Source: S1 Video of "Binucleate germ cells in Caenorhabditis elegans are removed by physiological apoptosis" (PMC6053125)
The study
The authors use live imaging, immunostaining and electron microscopy to examine the cell biology of germ cell apoptosis in the adult C. elegans hermaphrodite gonad. The germline is a syncytium: each germ "cell" is a membrane compartment around a nucleus, open to a shared core.

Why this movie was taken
To follow live germ cells just distal to (before) the gonad loop. The animal is a ced-1(e1735) mutant, in which dying cells are not engulfed by the somatic sheath cells. Green is PGL-1::GFP, a protein of the perinuclear P granules of germ cells; red is mCherry::PH, marking germ cell membranes. Single panel; distal is left, proximal right. X marks three cells the authors chose to follow; unmarked neighbours allow comparison. The printed clock is in minutes, 00' to 62', apparently about 2 min per step. No scale bar is visible. The last frame shows no green in any cell, so the green channel is probably not displayed there; do not read this as biology.

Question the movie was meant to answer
How do the PGL-1 signal and the size and shape of the marked cells behave over time, compared with their neighbours?

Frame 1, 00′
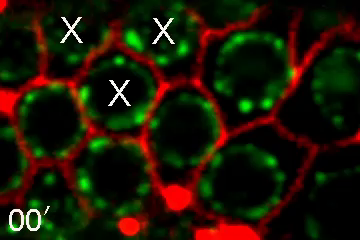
These are germ cells just distal to the gonad loop, probably in late pachytene. Each is a nucleus and its cytoplasm held in a membrane compartment, outlined by mCherry::PH, which stays open to the shared core (the rachis, not evident in this plane). PGL-1::GFP marks P granules, RNA-protein condensates known to sit over nuclear pores, so a ring of granules around a dark interior traces each nucleus. In this region many germ cells normally die by CED-3 caspase-dependent apoptosis, probably as nurse cells whose cytoplasm is left to growing oocytes. Sheath cells usually engulf the corpses through the receptor CED-1; without it, a dying cell's own changes can be followed with little interference from clearance.

At 00′ the three marked cells cannot be told from living neighbours. The one fully in view fills its polygonal compartment and has an intact granule ring as strong as those around it. The two beside it, cut off by the field edge, show scattered granules, most simply because the optical plane grazes their nuclear surfaces. Compartments toward the loop are larger, in keeping with germ cell growth there. The compact, intensely PH-labelled bodies lacking PGL-1 may be uncleared corpses from earlier deaths, though membrane accumulations are possible.

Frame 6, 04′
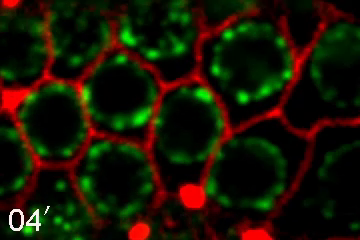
The marked cells are still outwardly healthy at 04′: none has rounded away from its neighbours or lost PGL-1. The fully visible one still fills its polygonal compartment, with P granules around a nucleus of unchanged size. The more distal edge cell is narrower between its side walls by about a sixth, but this comes with a shift of the optical plane, so it is not yet evidence of shrinkage. If these cells are already committed to die, caspase activity has not visibly altered their granules; the frames cannot show whether CED-3 is active.

Some granules look larger or brighter, including a patch on the proximal side of the visible nucleus, but the unmarked cell just proximal to it gains a similar patch. This is therefore not specific to the marked cells. P granules are liquid-like condensates that can fuse, yet a slight shift in optical plane explains the changes across several cells more simply. The same shift could account for the two edge cells' clearer granules and the smaller profile of the largest PH-rich body, which need not mean clearance.

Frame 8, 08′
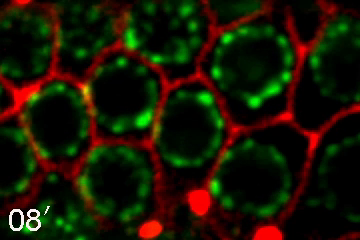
The marked cells still show no sign of dying. The fully visible one keeps its polygonal shape, its compartment and nucleus stay about the same size, and its P granules still surround the nucleus. The two edge cells keep PGL-1 too. Granules in the more distal one are scattered because its nucleus is cut obliquely, but they are no fainter than at 04′, and its compartment narrows no further.

The large granule patches in the fully visible marked cell and in its proximal neighbour persist through 08′, so they are probably stable granule clusters, whether or not a focal shift brought them into view. In a larger unmarked cell toward the loop, a separate granule now joins an adjacent band, perhaps by fusion of these liquid-like condensates, although a plane change could also link them. Either way, granule clustering is not peculiar to the marked cells. PGL-1 overlapping membrane on the distal side of several cells more likely reflects movement between channel exposures than granules leaving nuclei.

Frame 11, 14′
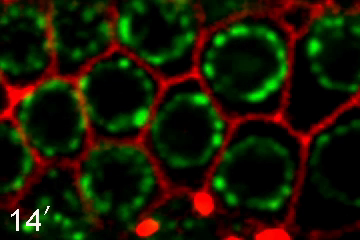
The marked cells have still not visibly entered the execution phase of apoptosis by 14′. The fully visible one keeps its polygonal outline, its nuclear size and its PGL-1, and its large granule patch has now held for several timepoints, which supports a stable cluster on the nuclear surface. In the more proximal edge cell, the scattered granules now form a partial ring around a dark nuclear interior. The plane probably cuts deeper through its nucleus, which strengthens the grazing-section reading. The more distal edge cell remains speckled, with PGL-1 if anything brighter than at 08′, although its compartment stays about a fifth narrower than at 02′. This could be early volume loss ahead of any PGL-1 loss, or a change in where the plane cuts its walls.

In the large unmarked cell toward the loop, the granule joined to its neighbouring band loses its knob and becomes part of a smooth crescent along the nuclear surface. Liquid-like P granules could fuse and spread this way, but the knob was still angular at 12′, so a tilt or plane change remains possible. The PH-rich bodies persist, compatible with corpses not being cleared without CED-1.

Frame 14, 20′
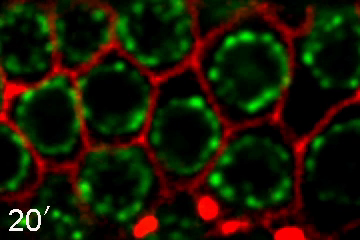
The fully visible marked cell now begins to lose PGL-1 before it changes size. Its granule patch loses its compact knob at 18′ and becomes a dimmer arc, and by 20′ its brightest granules are about a fifth weaker than between 02′ and 14′, while the proximal neighbour keeps its patch. The compartment and nucleus are as large as at the start, so the patch was not a permanent cluster and the dimming does not come from shrinkage. The granule may have spread or left the plane, but this could also be the start of general PGL-1 loss.

The more proximal edge cell shows a wall displacement: between 16′ and 20′, its boundary with the unmarked cell just proximal to the fully visible marked cell moves toward it. The strip of cytoplasm beyond its nucleus narrows, while the neighbour gains granule-free space around an unchanged nucleus. This could be early volume loss, but the cell is not clearly narrower between its side walls, so tilt in the shared wall or a focal change is at least as likely. The more distal edge cell's far side also tapers, with the same uncertainty.

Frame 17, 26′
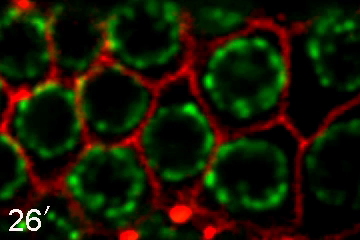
The fully visible marked cell is now shrinking while it loses PGL-1. The proximal arc fades by 22′ and the granule opposite the edge cells dims by 24′, leaving a thin, incomplete ring at 26′ at about half the early brightness. Over the same six minutes its compartment loses about a fifth of its cross-section, as its boundary with the edge cells moves inward around a nucleus of unchanged size, whereas neither flanking neighbour gets smaller. Cytoplasm is therefore lost first, possibly into the open syncytium.

The more distal edge cell drops abruptly to a few faint peripheral traces between 22′ and 24′. Unmarked neighbours keep bright granules, so photobleaching or a field-wide focal change is unlikely. Condensates may be dissolving or PGL-1 may be degraded; in UV-irradiated gonads its removal depends on autophagy (PMC6534287), but the frames show neither the route nor caspase activity.

The more proximal edge cell dims moderately but keeps clear granules and does not clearly shrink, so the three cells are not changing in synchrony.

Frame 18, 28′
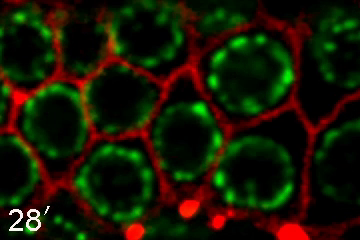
The fully visible marked cell keeps shrinking, while the PGL-1 it still has changes mainly in arrangement. The continuous arc that remained at 26′ breaks into small specks, but its brightest signal is about the same as two minutes before, so this step alone could be a small change of plane; the loss since 14′ cannot, because adjacent unmarked nuclei keep bright granules. The more distal edge cell stays nearly empty, with a few specks at its margin, whereas the more proximal one retains clear granules, so it still lags.

The visible cell's walls now lie almost against its nucleus, and its border with the unmarked cell opposite the edge cells moves inward, exposing a strip in that neighbour beside its unchanged nucleus. Nearly a quarter of its cross-section has gone since 20′. The membrane outline itself becomes smaller, so movement between the channel exposures cannot explain it; loss of cytoplasm fits best. The nucleus has shrunk little if at all, and the cell is still polygonal: PGL-1 loss and volume loss both precede any rounding.

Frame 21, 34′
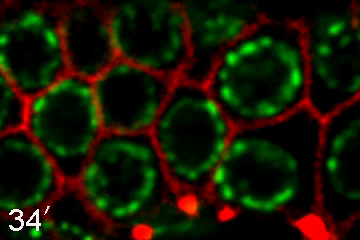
The fully visible marked cell continues to lose volume, now including some of its nucleus. Its compartment shrinks a little more by 30′ and then only slowly, reaching about seven tenths of its 20′ cross-section by 34′. The dark nuclear area inside its faint, broken granule ring is now about a sixth smaller than at 20′, while the nuclei on either side keep their size. The nucleus sinking out of the plane could contribute. Most of the lost volume is still cytoplasm. The cell remains attached and polygonal, and granule remnants persist at a nearly steady level, so PGL-1 clearance is incomplete.

The more proximal edge cell follows the same course: its ring becomes dimmer and more diffuse, and its proximal wall draws inward step by step. Focus could blur this nucleus. The more distal edge cell loses nearly all its remaining granules.

Beside the shrinking cells, the pointed end of the unmarked proximal neighbour flattens, and a granule-free space opens next to it. Its section does not grow, so this looks more like rearranged walls than uptake of the lost volume, and shifting tilted walls could look similar.

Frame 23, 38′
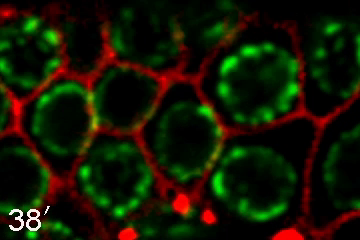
The dying programme keeps advancing in the marked cells, at different rates. In the fully visible one, remaining PGL-1 thins to a faint rim around a dark nucleus, and the compartment becomes a tilted diamond as its side opposite the edge cells shortens. Its cross-section is about a third below its early value, and shrinkage is now slow. It has not rounded or detached. The nucleus stays smaller than it was at 20′ but does not narrow further, so volume loss remains mainly cytoplasmic.

The proximal unmarked neighbour shows granule-free space around a nucleus of similar size, and its border bulges toward the shrinking cell, but its section hardly changes, so the space may simply reflect where its nucleus sits. Its granules dim on that side, so local tilt explains some fading.

The more distal edge cell, almost without PGL-1, narrows slightly further. The more proximal one keeps only a dim arc and patches and is slowly narrowing, supporting delayed loss. In a large unmarked cell toward the loop, two granules become one bright crescent, perhaps by fusion: condensates can rearrange in outwardly healthy cells without being lost.

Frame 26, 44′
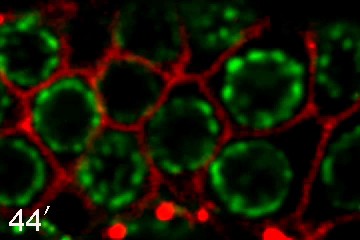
PGL-1 loss now extends clearly to all three marked cells. In the lagging, more proximal edge cell, the remaining arc and patches fade to a weak haze by 44′. Its side walls have drawn together by about a sixth since 28′, so here PGL-1 loss and narrowing run side by side. Its unmarked edge neighbour just proximal keeps discrete granules, which argues against bleaching or general dimming at the field edge. The more distal edge cell is essentially empty of PGL-1. The fully visible one drops, most sharply around 40′, to about a quarter of its early brightness. P granules are probably dissolving or their protein being degraded.

The fully visible cell shrinks only slightly further, to about two thirds of its original section; its walls curve somewhat more around the nucleus, but it remains attached.

The proximal neighbour's nucleus now sits close to the wall it shares with this cell, with distinct granules. The granule-free gap at 38′ therefore partly reflected nuclear position or channel offset, not added cytoplasm.

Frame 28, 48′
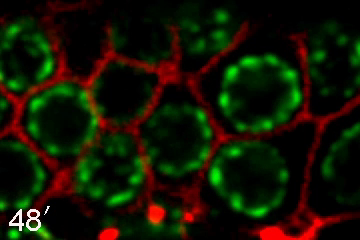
The marked cells now hold at a low-PGL-1 stage without visibly advancing to rounded, detached corpses. The fully visible one keeps only a faint, broken trace around a nucleus of about the same size, and its compartment has stopped shrinking measurably. Its walls look straighter and more angular than at 44′, so the slight curving seen then was not the start of rounding. The more proximal edge cell stays a weak haze, without PGL-1 recovery, and continues to narrow, while its edge neighbour keeps discrete granules. The more distal edge cell does not narrow further; its profile is slightly wider again.

mCherry::PH remains thick where the fully visible and more proximal marked cells meet the proximal neighbour, as it has since about 40′. Shrinking cells may gather slack membrane at this junction, but tilted walls seen face-on would look the same.

In the proximal neighbour, PGL-1 specks reappear along the nuclear margin that had dimmed, unlike the sustained loss in marked cells. A large living cell toward the loop shows its smooth distal crescent becoming beaded, so such crescents need not mean irreversible fusion; a plane change is also possible.

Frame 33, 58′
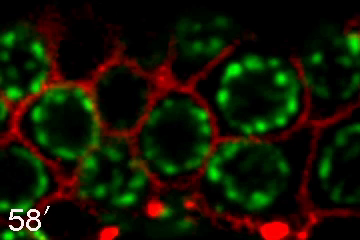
The fully visible marked cell now changes shape more than size. It keeps an angular outline until 52′, then its corners soften and it becomes more oval by 58′. Its cross-section falls only a few per cent over these ten minutes and stays a little over three fifths of the original, so this is mainly deformation of a cell that had already shrunk, not yet a round, detached corpse. Its nucleus also seems narrower, but PGL-1 is down to barely detectable rim traces, so its edge is hard to follow.

The more proximal edge cell loses most of its remaining haze and continues to narrow as its walls draw inward, to about two thirds of its 28′ width. The more distal one stays empty, and its profile in this plane widens again, so in-plane width is a poor guide to its volume. PH thickening persists at the junction with the proximal neighbour, consistent with slack or obliquely cut membrane.

The proximal neighbour's pointed end also flattens and its wall curves around the nucleus, so rounding alone does not mark death; this cell keeps its nuclear size and discrete granules. Granules appearing inside several unmarked rings suggest a plane shift, which could contribute to the shape changes but hardly to selective, sustained PGL-1 loss.

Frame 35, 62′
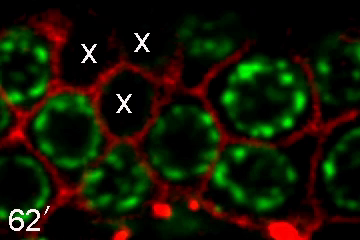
All three marked cells end the sequence nearly devoid of PGL-1, while living neighbours keep bright perinuclear granules. The fully visible one retains about a tenth of its early granule brightness, a trace on its proximal side, so its P-granule protein has probably been degraded or dispersed, and its nuclear edge can no longer be traced reliably.

That cell does not shrink between 58′ and 62′. Its border opposite the edge cells shortens further as the unmarked neighbours there converge, to about a third of its early length, leaving a lemon-shaped compartment with a short flat wall. The renewed points argue against progressive rounding. Neighbours may be closing in on a cell that has lost volume, though tilted walls could contribute. It is still attached, so formation of a detached corpse is not shown.

PH thickening at the junction becomes fainter and more diffuse, favouring obliquely cut membrane over stable slack. In the large unmarked cell toward the loop, two adjacent granules become one bright patch, perhaps by fusion, so healthy cells reorganise PGL-1 while marked cells lose it.

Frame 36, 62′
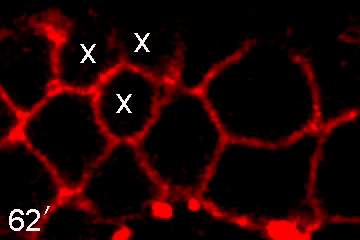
No time passes here: the clock stays at 62′ and only mCherry::PH is displayed, so the missing PGL-1 in living neighbours is not a loss, and the membranes are essentially unchanged.

Seen by its membrane alone, the fully visible marked cell occupies a compact compartment about two thirds the section of either flanking unmarked cell, with an apex between the two edge cells and a short flat wall opposite them; at 00′ it was larger than its distal neighbour. It still shares continuous walls with its neighbours, so in this plane it remains built into the germline; whether it is still open to the rachis cannot be seen. Membrane at the proximal junction looks diffuse and partly doubled, perhaps early separation of adjoining walls, but oblique sectioning is equally plausible.

The movie thus shows sustained, selective PGL-1 loss and, in the fully visible cell, loss of over a third of its cross-section that starts soon after the first dimming and runs alongside it, without a detached corpse or direct evidence of caspase activity.

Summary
C. elegans germ cells are nuclei in membrane compartments open to a shared core. PGL-1 marks P granules around each nucleus. Many cells normally die before the loop, probably as nurse cells, and without CED-1 their changes proceed with little engulfment.

Until about 16′ the visible marked cell looks like living neighbours. Its granules begin to dim at 18–20′, with the compartment still full size. From 20′ to 30′ it then loses over a quarter of its cross-section while granule brightness falls by more than a third. Shrinkage slows, and it levels off near 46′ at a little over three fifths of the original. Cytoplasm goes first; the nucleus is about a sixth smaller by 34′. PGL-1 keeps falling, to about a tenth by 62′.

The more distal edge cell narrows early and loses its granules abruptly at 22–24′. The more proximal one lags: it dims gradually from about 22′, narrows from about 28–30′, and is a weak haze by 44–48′. Neighbours keep bright granules, so the loss is selective. At 62′ the visible cell is compact but still attached. The movie shows neither caspase activity, closure from the core, nor a detached corpse.

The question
Largely answered for the fully visible cell. PGL-1 clearly falls in all marked cells: compare 14′, with granules in all three, with 34′, when two are depleted, and 48′, when all three are. Nearby unmarked cells keep theirs, arguing against bleaching.

The visible cell also shrinks clearly: compare 20′, 30′ and 62′. It starts larger than its distal neighbour and ends at about two thirds of that neighbour's section, without becoming a round corpse. The edge cells narrow between their side walls, but the field edge cuts them off and the distal one's profile widens again late. One plane gives section, not volume. The final 62′ frame informs only on membrane.

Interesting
1. PGL-1 starts to fall a few minutes before the visible cell shrinks, and then both proceed together. This fits reports that PGL-1 loss comes very early in germ cell apoptosis, and that after UV damage its removal needs autophagy (PMC6534287). The lead is short and seen in one cell; the early narrowing of the distal edge cell may even be the reverse order. Image PGL-1 with an autophagy and a caspase reporter, in volumes, and test whether ced-3 mutants still lose it.

2. Three touching cells begin to decline within about ten minutes. They could share a trigger or exchange signals through the core, but the authors chose them, so clustering may be selection or chance; confidence is low. Map all losses across many gonads against random expectation, and ablate one cell to see whether its neighbours respond.

3. Cytoplasm goes before nuclear volume, fast enough to suggest outflow through an open bridge. Elsewhere in this tissue, pressure differences drain small germ cells into larger ones, and some still shrink when CED-3 is depleted (PMC8548275); dying cells close their bridge 30–45 minutes before a corpse appears (PMC11376560). Here the distal neighbour's section is about a fifth larger at 62′ than at 00′ and the proximal one's about the same, so where the cytoplasm went is unknown. Measure volumes and bridge width in 3D and track photoconverted cytoplasm.

